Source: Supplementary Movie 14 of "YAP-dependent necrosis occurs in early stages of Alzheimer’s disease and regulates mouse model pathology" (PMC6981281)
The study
The authors use patient tissue, mouse models and human iPSC-derived neurons to study whether, when and how neurons die in Alzheimer's disease, and the part played by the transcriptional co-factor YAP.

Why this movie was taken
It belongs to a set (Movies 13-18) testing AAV-delivered YAPdeltaC, a neuronal YAP isoform, against an empty AAV (AAV-NINS) in cultured neurons. The lines are normal or carry the APP KM670/671NL mutation, heterozygous or homozygous, made by genome editing on the same background. From the order of the set, this is probably the heterozygous line without YAPdeltaC (empty-vector control), but the available legend is cut off, so genotype and treatment are unsure. Red: ER-Tracker (endoplasmic reticulum). Green: BTA1 (intracellular amyloid beta); red-green overlap looks yellow. Grey: apparently a transmitted-light image. Single panel. Methods state a ×60 setting and 30 min intervals for up to 48 h; no clock or scale bar is visible in the frames supplied.

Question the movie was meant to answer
What happens to the ER, the amyloid label and the cells themselves over time in this condition?

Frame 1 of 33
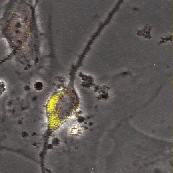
The central cell is an iPSC-derived neuron that is still structurally intact: its compact soma sends out two long, unbroken processes from opposite ends, and keeping these requires a working cytoskeleton and steady membrane supply. Its ER, reported by ER-Tracker, folds secretory and membrane proteins, including APP, and stores calcium. ER-Tracker and BTA1, the amyloid-beta label, coincide in a dense mass filling the cytoplasm along one flank and reaching the base of one process, while the paler, weakly labelled area beside it is probably the nucleus, set off-centre. Amyloid therefore seems to lie in or near the ER-rich cytoplasm from the start, although the signal looks near saturation and bleed-through between dyes could exaggerate the overlap.

A flatter neighbouring cell carries only sparse, speckled label around a probable nucleus with dark nucleoli, so dye load differs greatly between cells. Rounded bodies and granular clumps nearby may be remnants of dead cells, and a small labelled, refractile body touches the soma.

The Swedish APP mutation is known to increase beta-cleavage and amyloid production. The movie asks whether a neuron, probably heterozygous and without added YAPdeltaC, can keep its ER volume and plasma membrane stable; in related work, YAP loss is linked to ER ballooning and necrosis. No ballooning is evident yet.

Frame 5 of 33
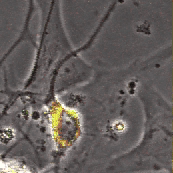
The neuron is still alive and motile, and it is rearranging its interior rather than swelling. Its soma shifts by roughly half its own length toward the lower process while the stationary clump farther off barely moves, and the opposite process stays unbroken but bends into a curve. This resembles nucleokinesis, in which microtubule motors and actomyosin are known to reposition nucleus and soma, though traction from the moving flat neighbours could also contribute.

The ER-rich cytoplasm is redistributed with it. The one-sided mass first splits into caps at both ends of the nucleus, then forms a thick flank with a rim around much of the nucleus. Dark, nucleolus-like spots now support calling the pale area the nucleus, so it should not be mistaken for an ER vacuole. ER-Tracker and BTA1 largely move together, with one exception: a thin BTA1-leaning streak appears for one frame on the flank facing a granular debris clump. It could be a small amyloid-containing compartment or dye-binding debris on the surface, and it is too brief to call amyloid build-up.

The small refractile body separates from the soma early, so it is probably debris or a shed fragment; its origin is unclear. No ballooning or membrane rupture is visible.

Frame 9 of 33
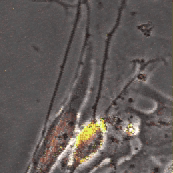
The neuron is still intact and is now being towed with its surroundings. Its soma, the granular clump touching it and the adjoining flat cell travel in the same general direction while the distant clump stays put, and the once-curved process pulls nearly straight, as expected under tension. This shifts the balance from my earlier nucleokinesis reading toward traction from neighbours, probably through actomyosin and cell adhesions. The flat cell also narrows into a spindle with brighter edges and uncovers bare substrate behind it. Its stronger ER-Tracker signal comes and goes, so thickness or focus is likelier than ER expansion.

Inside the neuron, the ER-rich mass remains packed along one flank of the nucleus. At the pole beside the clump, a small patch becomes BTA1-dominant, most clearly just before this frame, then overlaps ER-Tracker again. It could be amyloid in a non-ER compartment such as endosomes or lysosomes, or labelled debris on the surface; movement between channel exposures could also separate the dyes. There is still no ballooning or rupture.

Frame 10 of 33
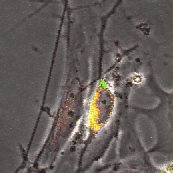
The neuron travels fast along its upper process this interval, and part of the motion now looks like its own. The flat neighbour and the debris move the same way while the distant clump stays put, so shared traction continues. But the soma advances farther than the kink in that process, and the stretch between them shortens by roughly a quarter without buckling as the lower process trails behind. This revives nucleokinesis as a contributor, probably microtubule motors and actomyosin drawing the soma into its leading process, and tempers my earlier emphasis on towing.

The soma turns upright, its ER-rich mass narrowing to a strip beside the nucleus. At the base of the leading process, a compact BTA1 patch now lacks visible ER-Tracker. A lag between exposures should leave an ER-Tracker-only rim at the opposite pole; none is clear, so a distinct compartment, perhaps endolysosomal, or adherent debris is likelier. The nucleus and soma outline remain intact, without ballooning.

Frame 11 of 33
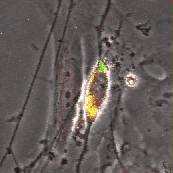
The neuron is pulling itself along its leading process. The soma advances about a third of its length while the kink ahead moves back toward it, so the stretch between them shortens by nearly half and stays straight. A purely towed soma should not draw the kink backward, which strengthens the case for nucleokinesis, probably microtubule motors and actomyosin. The flat neighbour travels a similar distance the same way, however, so shared traction may still contribute.

The soma narrows into a spindle with a brighter phase halo, consistent with a thicker, less spread cell. Its ER-rich mass concentrates behind the nucleus, leaving only a thin flank, which looks like redistribution rather than ER expansion.

The BTA1-dominant patch persists ahead of the nucleus, now within the tapered cell outline. That favours an intracellular compartment, perhaps endolysosomal, over loose debris. A faint ER-Tracker-leaning edge now trails, so some exposure lag is possible, though explaining the whole patch that way would take a large lag. No ballooning or rupture is visible.

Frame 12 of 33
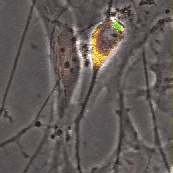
The neuron moves ahead again, and its soma then relaxes from a spindle into a shorter, broader pear. Processes, branch points and the flat neighbour all jump the same way, by about a soma length for the neuron itself, while a background mark holds still. The loosely attached cell layer is therefore shifting over the dish, rather than the whole field drifting. The distant clump that had stayed put is no longer at its site, where other cell processes now lie, so it was probably swept along or hidden by them. The soma still gains about a third of its length on the flat neighbour's nucleus. That favours its own nucleokinesis over simple towing, although the leading process's kink is no longer clearly visible to test this.

The nucleus looks rounder and sits near the leading pole, as if released from compression. Soma width rises as length falls, so this fits shape recovery better than swelling. The ER-rich mass spreads from the rear back along one flank without an obvious gain in area.

The BTA1-dominant patch remains at the leading pole, now beside the nucleus. Its persistence through the reshaping supports a cell-associated compartment, perhaps endolysosomal. The trailing process stays continuous, with no ballooning or rupture.

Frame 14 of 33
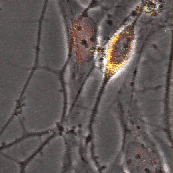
The neuron stops advancing and stretches back into a spindle. Its soma shifts sideways and slightly back toward the trailing process, while the debris clump that had touched it moves off, leaving a widening gap bridged by a process. The flat neighbour moves forward past the soma while a background mark stays in place, so the cells are moving relative to each other. Tension through the leading process probably reshapes the soma, with the motor-driven nucleokinesis paused.

The BTA1-dominant patch first shifts to the junction with the clump, then disappears from the soma, while mixed BTA1 and ER-Tracker specks appear in the departing clump. This weakens my earlier endolysosomal reading: adherent, dye-binding debris now fits better, although a shed compartment, transport into the process or loss of focus remains possible. The loss should not be read as amyloid clearance.

Behind the nucleus, the labelled ER-rich mass becomes smaller and patchier, leaving a thin rim along both flanks, and BTA1 there drops more than ER-Tracker. Redistribution or focus could explain the patchiness; the uneven drop also fits bleaching or loss of the amyloid dye. The outline narrows and stays continuous, with no ballooning or rupture.

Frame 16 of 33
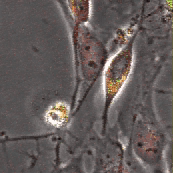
The neuron has reversed, then stretched: in the first step its soma backs by about half its length toward what I called the trailing process, and in the second it edges sideways and lengthens back along the upper one. "Leading" and "trailing" therefore no longer describe a fixed polarity. The flat neighbour moves steadily downward through both steps, while another flat cell on the far side moves oppositely and a background mark holds still. Uneven traction or pull through the rear process therefore fits better than whole-field drift, though reversed nucleokinesis could contribute to the first step.

The ER-rich mass leaves one flank of the nucleus, appears along the other, then gathers at the rear. Probably the nucleus shifts or the soma rolls. ER-Tracker and BTA1 are both dimmer, BTA1 more so, with scattered BTA1-leaning specks too small to call aggregation. The soma stays slender, without ballooning or rupture. Labelled debris beside the soma apparently slips to the base of the upper process, supporting the adherent-debris reading.

A second labelled neuron-like cell enters above. A rounded, refractile labelled cell also appears near the neighbouring processes; its pale centre could be nucleus or vacuole, so detachment, migration and dying all remain possible.

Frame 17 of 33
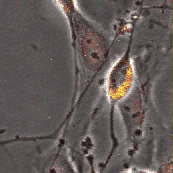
The neuron compacts from a spindle into a shorter oval with little gain in width, so this is shape recovery, not swelling. Its upper pole draws in most while the lower process stays continuous but bends, suggesting less axial tension on the soma. The adjacent flat cell and debris clump move away from it as background marks barely shift, so uneven local traction still fits better than field drift.

ER-Tracker and BTA1 brighten together in a dense crescent along one flank and below the nucleus, and the BTA1-leaning specks are no longer distinct. The flat neighbour brightens far less, so a global exposure change is unlikely. Packing of the cytoplasm into a thicker soma, or better focus, probably explains much of the gain; ER expansion or new amyloid cannot be inferred.

The rounded labelled cell is gone, with no obvious remnant at its site. Detachment fits well, but migration or lysis between frames remains possible. The central neuron shows no ballooning or rupture.

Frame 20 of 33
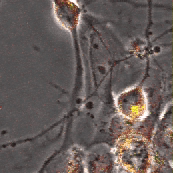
The neuron backs farther along its lower process, most of it in the first two steps, then slips sideways and rounds up. The debris clump and flat neighbour shift the same way while a fixed background mark barely moves, and the upper process keeps roughly its length, so shared traction still contributes. But the soma outpaces the flat neighbour, suggesting pull from the lower process or reversed nucleokinesis. That process is no longer distinct beneath crowding labelled cells, so retraction cannot be assumed.

The soma broadens as it shortens, without clear area gain, and one side draws to a corner where another process touches it: relaxed axial tension, not ballooning. ER-Tracker and BTA1 condense together from a flank band into a small patch beside the nucleus, with a mottled rim. Cytoplasmic repacking or focus is likelier than ER loss or amyloid aggregation.

A large rounded cell with a labelled ring and pale, granular centre now lies just below. It could be rounding, dying or vacuolated; one frame cannot tell.

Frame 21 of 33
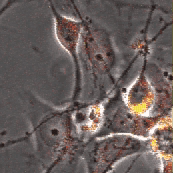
The neuron reverses again: its soma moves about a third of its length back toward the upper process, and the stretch up to the clump shortens by roughly a third while staying taut. The clump and a fixed background mark barely shift, so neither field drift nor towing of the whole unit explains this. Nucleokinesis, or release from the rear as the upper process pulls, fits better. The earlier corner contact is gone and the lower pole is now smooth, suggesting the lower process detached or retracted, although neighbours could still hide it.

The soma changes from a broad polygon to a teardrop of similar area. ER-Tracker and BTA1 together rebuild a thick crescent behind the nucleus, supporting repacking rather than ER loss last time. BTA1 does not rise relative to ER-Tracker as the crescent rebuilds, so there is no sign of amyloid gain.

The second neuron above also slides along its lower process. The large ringed cell has probably shifted sideways, so its fate is unresolved. A refractile, patchily labelled body with dark inclusions appears among the flat cells, possibly a dying cell or debris. The central neuron shows no ballooning or rupture.

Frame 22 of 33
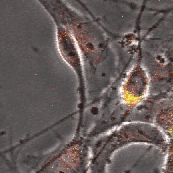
The neuron moves farther toward its upper process, this time mostly carried along by its neighbours. Its soma, the debris clump and the adjacent flat cell shift the same way by similar amounts, while a background mark stays put and the second neuron slides the opposite way. Local cell traction therefore explains more than field drift. The stretch up to the clump shortens only slightly, leaving a small part for nucleokinesis.

A labelled process again tapers from the lower pole, so my suggestion that it had detached was probably wrong, although fresh outgrowth is possible. ER-Tracker and BTA1 together leave one flank and form a cap at the base of this process, with a thin rim around the nucleus. Soma area barely changes: repacking, not ballooning or clear amyloid gain.

The second neuron narrows into a spindle, probably under axial tension. The refractile, patchily labelled body is gone from its site, and a compact dark body now lies nearby. Detachment or breakdown is plausible, but death was not seen directly.

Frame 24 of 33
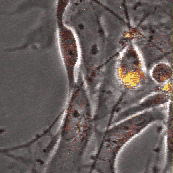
The neuron advances along its upper process in both steps, and its soma closes the remaining stretch to reach the debris clump. The clump moves the same way but less than half as far, and the background mark holds still. I had called the previous step mostly towing; here nucleokinesis, or pull through the upper process, must add to traction from the flat cells, which also shift that way. The lower process is now a long, thin strand, apparently continuous to the soma's rear, supporting my correction that it had not detached.

The soma first rounds, then tapers toward the clump with little area gain. ER-Tracker and BTA1 pack together behind the nucleus and rise along its flanks: cytoplasmic repacking, not ballooning. The clump's label brightens too, so dye-binding debris or focus could mimic amyloid gain.

A smooth, rounded, refractile cell now sits beside the neuron, near where a speckled flat cell was moving. It could be that cell rounding for division or detachment, a dying cell, or a newcomer.

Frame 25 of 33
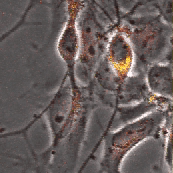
The neuron keeps advancing toward the junction of its upper processes and pushes against it. Its soma and the junction both shift toward the second neuron, but the soma also moves farther up, while a background mark holds still. Local traction probably carries both, with nucleokinesis or pull through the upper process adding the rest. The lower process stays attached and straight, and the rear of the soma now tapers into it, suggesting that tension has returned there.

The soma becomes a slightly slimmer oval with no gain in area. ER-Tracker and BTA1 stay together in a cap behind a clear, intact nucleus and extend into the base of the lower process: repacking, not ballooning. The debris clump loses most of its BTA1 signal, so its earlier brightening was not lasting amyloid gain.

The second neuron relaxes from a spindle into a pear, with label gathering at the base of its upper process. The smooth rounded cell is gone, and a broad flat cell occupies its place. Respreading is plausible, making death less likely, but replacement by a neighbour cannot be excluded.

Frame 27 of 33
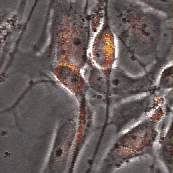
The central neuron stalls while the second neuron makes the larger move. That neuron's soma travels down its lower process, slowly and then fast. A side branch that left the process below the soma now joins the soma itself, so the soma has moved through the branch point. Simple drift would not do this; nucleokinesis, probably driven by microtubule motors and actomyosin, fits better. Brighter label lies behind the nucleus as a thin band, where the flat cell overlaps it, and weaker ER-Tracker already lines the lower process well ahead of the soma, so its ER reaches into the path it is taking. Its upper process is no longer clear, either withdrawn or hidden by the flat cell.

The central soma slips sideways with little net advance. The debris clump first separates from it, then lies alongside a straight upper process, so my picture of the soma pushing against a junction was probably wrong. ER-Tracker and BTA1 move together from the rear cap to one flank, beside a still-visible nucleus. Soma width is similar and the lower process continuous: repacking again, without ballooning or rupture. BTA1 falls slightly relative to ER-Tracker, so nothing here suggests amyloid gain.

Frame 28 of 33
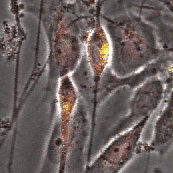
The second neuron keeps moving down its lower process, which argues for sustained nucleokinesis: its soma descends by about half a length, while the central neuron mainly shifts sideways. As it moves, it changes from a broad wedge to a slim spindle, probably under renewed axial tension. Its brightest ER-Tracker and BTA1 signal changes from a thin band at the rear to the front pole, continuing into the lower process. Cytoplasm flowing ahead of the nucleus would fit, but that process already carried label, so the soma may also have moved up to ER lying ahead of it; the nucleus is now hard to delimit and soma rolling is possible too. The side branch no longer visibly joins the soma, so it has detached, withdrawn or become hidden.

The central neuron tapers at both ends without obvious gain in area, and both processes remain continuous. Its label packs into a smaller, brighter patch along the same flank. BTA1 gains on ER-Tracker in both neurons at once, so focus or exposure may contribute and amyloid accumulation cannot be inferred. Neither neuron balloons or ruptures.

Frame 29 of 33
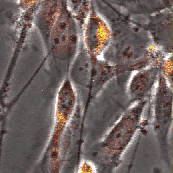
The two neurons now part: the central soma backs up toward its upper process by roughly a third of its length, while the second neuron creeps farther down its own. A background mark holds still, so this is not field drift. The flat cell between them moves the same way only about half as far, and the flat cell on the other flank moves oppositely. Shared traction can therefore account for part of the central soma's shift, with pull through its upper process or nucleokinesis probably adding the rest. The second neuron's descent slows, but its nucleus is readable again behind the label, supporting ER-rich cytoplasm lying ahead of the nucleus during nucleokinesis over soma rolling.

The central soma shortens with little gain in width. ER-Tracker and BTA1 together spread from the compact flank patch to the lower pole, beside a clear nucleus: repacking, not ballooning. Its lower process stays continuous, while the upper one is obscured near a granular clump.

The flat cell on the other flank pulls back its lower edge. A rounded, refractile labelled cell appears along the central neuron's lower process; arrival, detachment or dying are all possible.

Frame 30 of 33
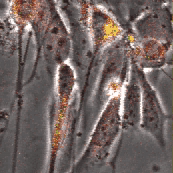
The second neuron reverses its descent: its nuclear region backs up by about half a soma length while a background mark holds still, so this is not field drift. ER-Tracker and BTA1 stretch into a long, thinning stream within the lower process instead of returning with the nucleus. Nucleus and ER-rich cytoplasm seem only loosely coupled, probably with the cytoplasm still anchored or transported ahead. The rear becomes blunt and refractile, which could mean lost tension or a neighbour pulling away.

The central neuron goes from oval to triangle as one flank draws to a corner facing the incoming granular clump. Adhesion or a hidden process probably transmits that pull. Its label packs into that corner beside a still-clear nucleus, and the lower process stays continuous: no ballooning or rupture. BTA1 keeps nearly the same proportion to ER-Tracker in the packed patch, so the brightness reflects packing rather than amyloid gain; the clump is bright too.

The rounded cell leaves the lower process, while a similar refractile body appears among the flat cells; relocation after detachment is possible, but its identity is uncertain. Another labelled cell enters above.

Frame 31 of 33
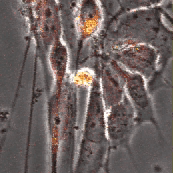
The second neuron draws its nucleus farther away from its ER-rich cytoplasm, which strengthens the idea that the two are loosely coupled. Its nuclear region backs up by roughly two thirds of a soma length more while a background mark holds still, yet the far end of the ER-Tracker/BTA1 stream stays in place as a patch low in the process. The stream between them has faded to a thin, weakly labelled strand, and label in the lower process falls by about half, so some cytoplasm may have dispersed or left focus. A flat cell's nucleus now lies beside the patch, so that cell could add some of this signal. The neuron's blunt rear now tapers toward the flat cell above, so upward pull through a process or adhesion is likelier than simple loss of tension.

The central neuron retreats up and sideways, and its corner relaxes into an oval. Its label moves from that corner to the base of the lower process, beside a still-clear nucleus. The visible soma is not ballooned or ruptured, though its top is cut off.

The granular clump follows but loses most of its label, so its earlier signal was not stable amyloid. A rounded, refractile cell, probably the body seen among the flat cells, now overlies the lower process with much brighter label. Rounding, dying or better focus could explain this; its lysis is not seen.

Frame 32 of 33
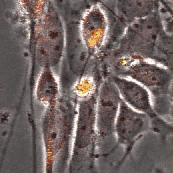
The local cell sheet reverses direction and carries both neurons back down, while a background mark holds still. The second neuron moves farthest: its nuclear region descends by nearly a soma length, with the flat cell above following. Its ER-Tracker/BTA1 patch moves down only about half to two thirds as much, so the gap between nucleus and ER-rich cytoplasm narrows by roughly a sixth. The nuclear displacement therefore looks partly reversible, probably from shifting traction, with nucleokinesis perhaps adding the excess. The soma becomes a plumper teardrop, consistent with eased tension.

The central neuron's whole soma is visible again, with an unbroken oval outline and a clear nucleus. ER-Tracker and BTA1 remain together behind the nucleus, with a compact patch packed at the base of the intact but tilted lower process. There is no ballooning or rupture, and the proportion of BTA1 to ER-Tracker is unchanged, so the patch shows packing rather than amyloid gain.

The rounded cell moves down with the central neuron, still bright and refractile. Persistence makes a brief focus effect less likely, but rounding and dying remain unresolved.

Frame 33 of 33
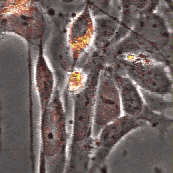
The central neuron ends the movie intact. Its soma moves sideways with little shift along its axis, and lengthens into a teardrop with both processes visible, consistent with renewed axial tension. ER-Tracker and BTA1 spread together from the compact patch into a crescent behind and along a clear nucleus: repacking again, not ballooning.

The second neuron moves slightly back up and narrows from a teardrop to a spindle as the flat cell above withdraws, leaving a smooth, rounded edge against bare substrate. Pull through its upper process probably stretches it. The labelled patch in its lower process is no longer seen there; it may have dispersed or left the field or focus, so this is not evidence of amyloid clearance. A background mark still holds its place, so these unequal shifts are real cell movement, not field drift.

The rounded cell has travelled with the central neuron and persists without visible lysis, its fate unresolved. Over the movie, the central neuron keeps reshaping and redistributing its ER, but its width stays within a narrow range and it never balloons or ruptures. Its ER-Tracker brightness ends near where it began while BTA1 falls to about half relative to it. Dye bleaching or loss is the likelier cause, so this shows neither amyloid build-up nor proven clearance.

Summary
A bipolar iPSC-derived neuron keeps its shape through cytoskeletal tension and adhesion while its ER, with overlapping BTA1 signal, is repacked around the nucleus. With no clock visible, times assume one frame per 30 min, about 16 h in all. Early on (frames 1-9, 0-4 h) the soma shifts and its ER-rich mass redistributes. It then advances along one process (frames 10-12, 4.5-5.5 h), probably by nucleokinesis plus traction from a shifting cell layer. It stalls and mostly backs up (frames 14-20, 6.5-9.5 h), advances again (frames 21-25, 10-12 h), and then shifts irregularly to the end. Marks that hold their place behind the cells show that this is cell movement, not field drift. The soma alternates between spindle, oval and teardrop at nearly constant width, so these look like tension changes rather than swelling. A second neuron descends its process, then backs up, leaving labelled cytoplasm ahead of it in the process (frames 27-31, 13-15 h). The culture becomes crowded with flat cells. At frame 33 the central neuron still has a clear nucleus, a continuous outline and processes.

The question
The movie answers this partly. The central neuron survives throughout: frames 1, 12, 21, 28 and 33 show an intact outline and nucleus, with no ER ballooning or rupture. Swelling would be recognisable: in Movie 8 of the same paper (heterozygous, before treatment) a neuron rounds up and a pale sphere with an ER-Tracker rim grows beside its BTA1-dense core. Here the ER moves between flank, cap and crescent at similar average brightness, though brief clipping of the brightest ER signal could hide a modest expansion. BTA1 does not build up: in the central soma its ratio to ER-Tracker falls from about 0.8 (frames 1-5) to 0.4 (frames 29-33). It also falls in Movie 15, so bleaching or dye loss is likelier than clearance. Rounded labelled cells (frames 16, 20-21, 24, 29-33) could be dying, but no lysis is seen. One neuron in one field, with uncertain genotype and treatment, cannot give a death rate or test YAPdeltaC.

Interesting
First, the second neuron's nucleus retreats by more than a soma length (frames 29-31) while label stays far down its lower process, then partly returns (frame 32). Nuclear and ER positions may be only loosely coupled, with the ER anchored or transported separately. I am moderately sure of the separation, less of the mechanism, because the process already held label before the descent and a flat cell overlaps it. Nuclear and ER reporters with z-stacks, plus dynein or myosin inhibition, would test it.

Second, the BTA1 signal may not be all amyloid. A BTA1-leaning streak or patch recurs where the soma faces a granular clump (frames 4-13), then is lost from the soma as the clump departs, and the rest follows the ER. Thioflavin-T, another benzothiazole amyloid dye, also stains neuronal cell bodies in a Nissl-like way (PMC11496653), so some ER-like BTA1 signal could be of that kind; that is a guess for this dye. A LAMP1 reporter, single-dye and bleaching controls and amyloid-beta immunostaining after imaging would separate these readings.

Third, flat cells come to crowd a sparse field, and the neurons often move with them (compare frames 1 and 33). Neighbours may load neurons mechanically, as forces from neighbouring cells are known to do in collective neuronal migration (PMC7490296). This could matter because YAP is known to respond to tension in other cells. The shared movement is fairly certain; any YAP effect is speculation. Cell-type markers, traction microscopy and sparse neuron-only cultures with YAP readouts would test this.

